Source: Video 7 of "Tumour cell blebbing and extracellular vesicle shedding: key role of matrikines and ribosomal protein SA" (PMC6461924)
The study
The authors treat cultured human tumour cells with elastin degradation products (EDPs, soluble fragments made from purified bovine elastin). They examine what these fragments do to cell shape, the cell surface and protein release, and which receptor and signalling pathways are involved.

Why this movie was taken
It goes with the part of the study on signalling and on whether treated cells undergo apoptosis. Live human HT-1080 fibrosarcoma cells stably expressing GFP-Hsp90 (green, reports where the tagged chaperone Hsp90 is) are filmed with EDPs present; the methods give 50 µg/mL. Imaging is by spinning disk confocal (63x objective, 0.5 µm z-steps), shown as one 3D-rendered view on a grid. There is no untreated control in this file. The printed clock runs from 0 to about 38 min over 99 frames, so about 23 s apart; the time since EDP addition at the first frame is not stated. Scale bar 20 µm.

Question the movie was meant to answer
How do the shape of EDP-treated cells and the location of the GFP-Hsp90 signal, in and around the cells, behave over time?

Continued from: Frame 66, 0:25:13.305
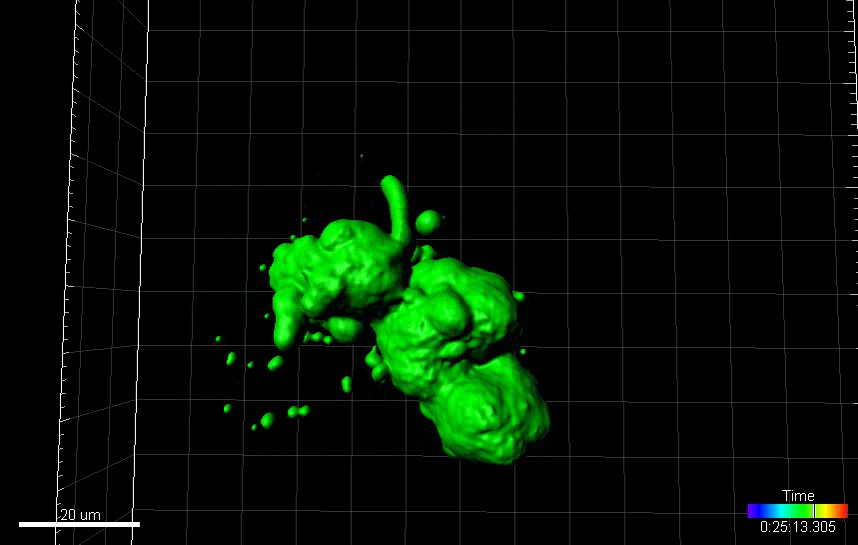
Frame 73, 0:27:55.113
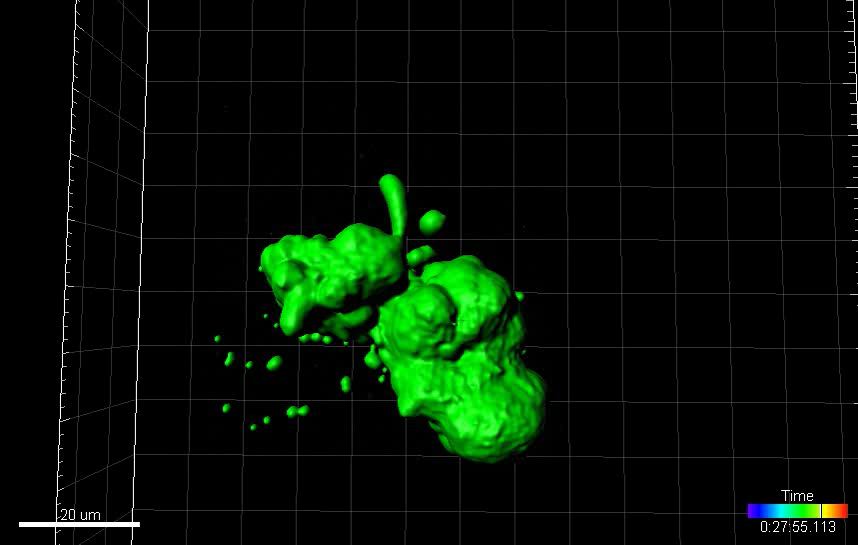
The middle cell's slow bleb has still not retracted after nearly four minutes, and widens from about 7 to 11 µm within the last 23 s, its surface turning bumpy. Membrane probably peels further from the cortex at the bleb's base, while the bumps may mark cortex re-forming beneath it. Slow retraction is local, because the dome raises a round lobe by 25:36, fills out by 25:59 and crumples by 27:32.

The upper cell draws its new arm into a broad taper by 26:22, raises a bleb about 5 µm wide at its base by 27:09, and then extends a short club again. The rounded lobe beneath it flattens to a sliver, probably drained or turned edge-on.

One of the fixed Hsp90 bodies abruptly shrinks between 27:32 and 27:55, from about 2.4 to 1.3 µm across, without moving, while its neighbours keep their size. That local step suggests loss of part of the body or leakage of its contents rather than general fading, though a body near the rendering threshold could also drop this way. A curved stalk joins the middle cell to a small body near the detached head at 27:09, again revealing a usually hidden link. The head repeatedly puts out a tiny point but hardly drifts, so an adhesion or tether may be holding it. No cell fragments.

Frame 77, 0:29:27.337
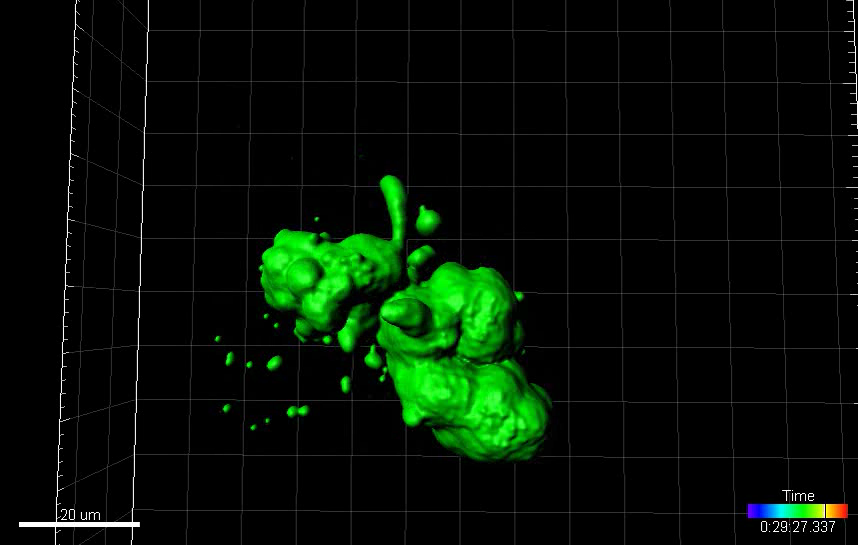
The middle cell finally contracts its long-lived bleb while forcing a new protrusion from its top. The broad bleb shrinks by 28:18, a stub appears on it by 28:41, and by 29:27 this is a smooth cone about 8 µm long, swung toward the upper cell. Cortex has probably re-formed under the old bleb and is squeezing cytosol, with GFP-Hsp90, through a remaining weak spot: a bleb growing on a bleb. The first bleb was thus slow to retract rather than permanently stalled.

The upper cell takes its short club back into the flank. In the last 23 s its surface gains pits and knobs about 1 µm wide, perhaps many small blebs or patchy cortical contraction. One tiny body appears just beyond it, its origin unresolved. The sliver beneath refills into a lobe by 28:41, then narrows, so it had not been lost. The club-shaped finger holds still and the distant Hsp90 bodies keep their places; the one that shrank does not recover and dims further. No cell breaks up.

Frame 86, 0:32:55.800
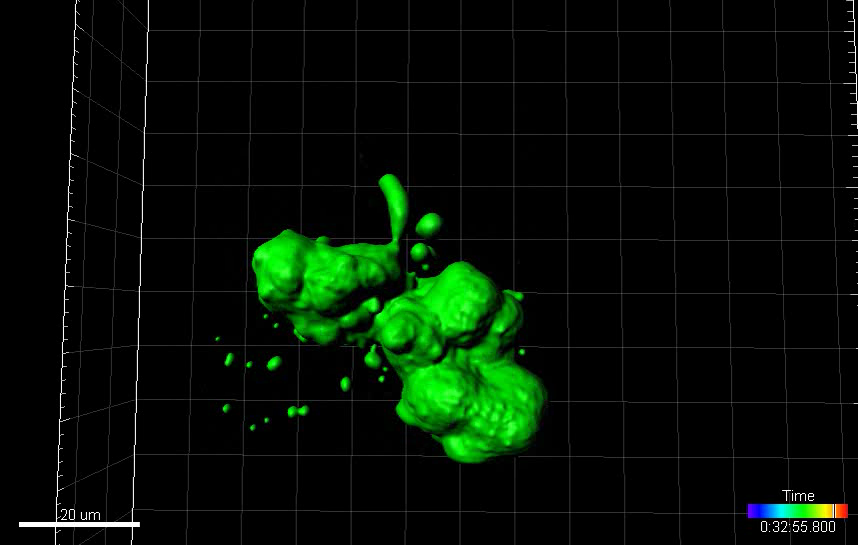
The middle cell takes its top protrusion back in stages, over about three minutes rather than seconds. The smooth cone turns stubby and bumpy by 30:13, is a rounded knob by 31:46, and finally sits as a small knob on a broader lobe. Cortex has probably re-formed and is contracting under it, although tilting toward the viewer would also shorten it. The dome swells into one smooth hemisphere by 30:13, then splits and narrows. The lowest cell rounds, and its surface looks continuous with the dome at 31:00 before clefts return, so brief contact can look like fusion.

The upper cell loses its pits and knobs and forms a smooth, rounded outer end by 32:55; that roughness was reversible, not early break-up.

The small body beneath the detached head fades to a faint ghost at 31:00 and is back by 31:46, so even whole Hsp90 bodies can drop out of the rendering. The finger keeps its thin neck, and no clear release is seen.

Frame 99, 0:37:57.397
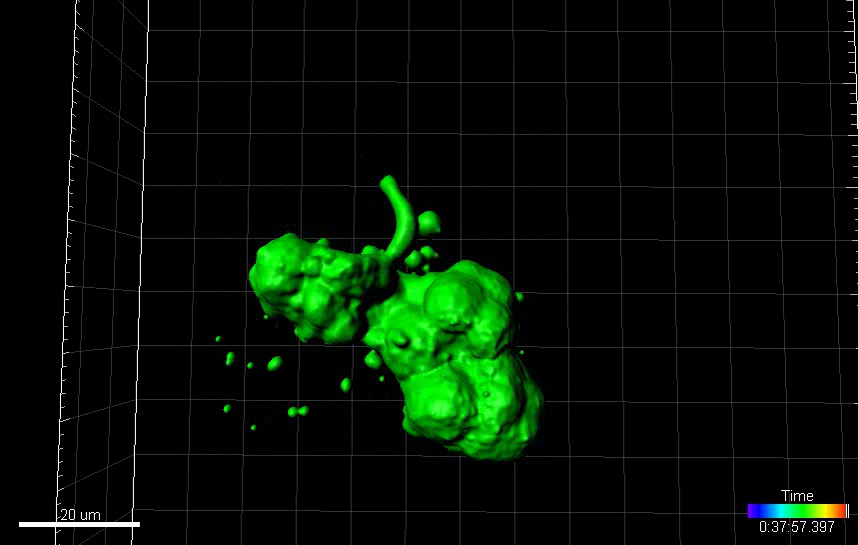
The upper cell makes one more large bleb and takes it back, so blebbing remains reversible to the end of the film. By 34:52 a rounded lobe about 7–8 µm long emerges beneath it and its tip seems to meet a fixed Hsp90 body, which stays in place. The lobe is a ball against the flank by 36:24, is merging by 37:11, and is largely taken in at the end. A hidden neck and cortical re-contraction fit this better than shedding and recapture. The lowest cell pushes out angular lobes by 37:11, then rounds, while the middle cell's smooth, round lobe at 37:34 becomes uneven with a small knob within 23 s.

The detached head shows its best evidence of a tether: at 33:19 a thin neck joins it to the small body below it, the region where a stalk had earlier reached the middle cell. The neck is gone in the next frame, yet the head still extends tiny points without drifting, so a usually hidden thread is more likely than a free vesicle, though brief contact between two bodies is possible. The club-shaped finger's neck thickens into an even tube with its tip fixed, supporting continuity with the cell.

The fixed body that had shrunk finally disappears. Over 38 minutes the cells neither fragment nor visibly lose cytosolic Hsp90. That argues against late apoptosis, but this rendering cannot exclude an early stage or soluble Hsp90 release, nor, without a control, attribute the blebbing to EDPs.

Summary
These HT-1080 cells behave like a contractile, pressurised cortex around cytosol filled with GFP-Hsp90. In other blebbing cells, actomyosin tension forces cytosol through weak cortical spots, then a re-formed cortex pulls the membrane back over one to two minutes (PMC4632591). That probably happens here. The cells are already contracted and blebbing at 0:00. The upper cell's outer edge hollows by 3:28–5:25, as if held between two anchored processes, and straightens by 12:45. The lowest cell throws out a paired bulge at 4:38 and loses it by about 5:01; a large lobe rises by 11:12 and has collapsed by 11:35. The upper cell reabsorbs its sidearm by about 15:07, then grows another arm by 23:17. The lowest cell blebs repeatedly from one side (18:38, 20:58, 21:44, 23:17). The middle cell holds one bleb for about four minutes (24:03–27:55) before contracting it and raising a new protrusion. Blebbing is still reversible at the end, with no fragmentation or obvious loss of cytosolic signal. By then the upper cell has partly withdrawn from its neighbours. Most separate Hsp90 bodies stay fixed, but one shrinks abruptly at 27:32–27:55 and is gone at 37:57.

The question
The movie answers this partly. Shape is clear: the cells stay contracted and bleb reversibly throughout (4:38–5:01, 11:12–11:35, 34:52–37:57). Hsp90 stays mainly inside cells and their protrusions. Separate bodies are present from 0:00, so their origin was not filmed. The best shedding candidate, the detached head, now looks more likely tethered: links appear and vanish (6:34, 7:21), a stalk joins the middle cell to a small body near it (27:09), and a neck joins the head to the small body below it (33:19). No release is shown. Soluble release cannot be assessed from a surface rendering. The lack of break-up over 38 minutes argues against late apoptosis but not an early stage. With no untreated control in this file and unknown treatment time, neither blebbing nor Hsp90 location can be attributed to EDPs from it alone. In the study's companion films, an untreated GFP-Hsp90 cell stays spread, with thin ruffles instead of round blebs, for two minutes, and an EDP-treated cell rounds up and then spreads again. These unmatched examples fit a reversible EDP response.

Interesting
1. The upper cell's finger keeps its tip nearly fixed from 13:56 to 37:57 while the cell body draws away, lengthening it from about 7 to 13 µm. It may be an anchored membrane tube or retraction fibre filled with cytosol. Moderately sure. Test with a membrane dye, actin and integrin labels, and photobleaching of GFP-Hsp90 to check continuity.

2. Bleb lifetimes differ widely: some vanish within a frame or two, while the middle cell's lasts about four minutes and then apparently grows another on top. Local cortex repair may differ between blebs. Fairly sure of the timing, less of the cause. Test with faster imaging of actin, ezrin and myosin, with and without ROCK inhibition.

3. The fixed Hsp90 bodies may mark a footprint of earlier cell spreading. One drops from about 2.4 to 1.3 µm across within 23 s, without moving, while its neighbours keep their size, and later vanishes. It could break, leak its contents or fall near the rendering threshold. Sure of the step, low confidence in the cause. Test by examining raw z-stacks with membrane and substrate labels, starting before EDP addition.

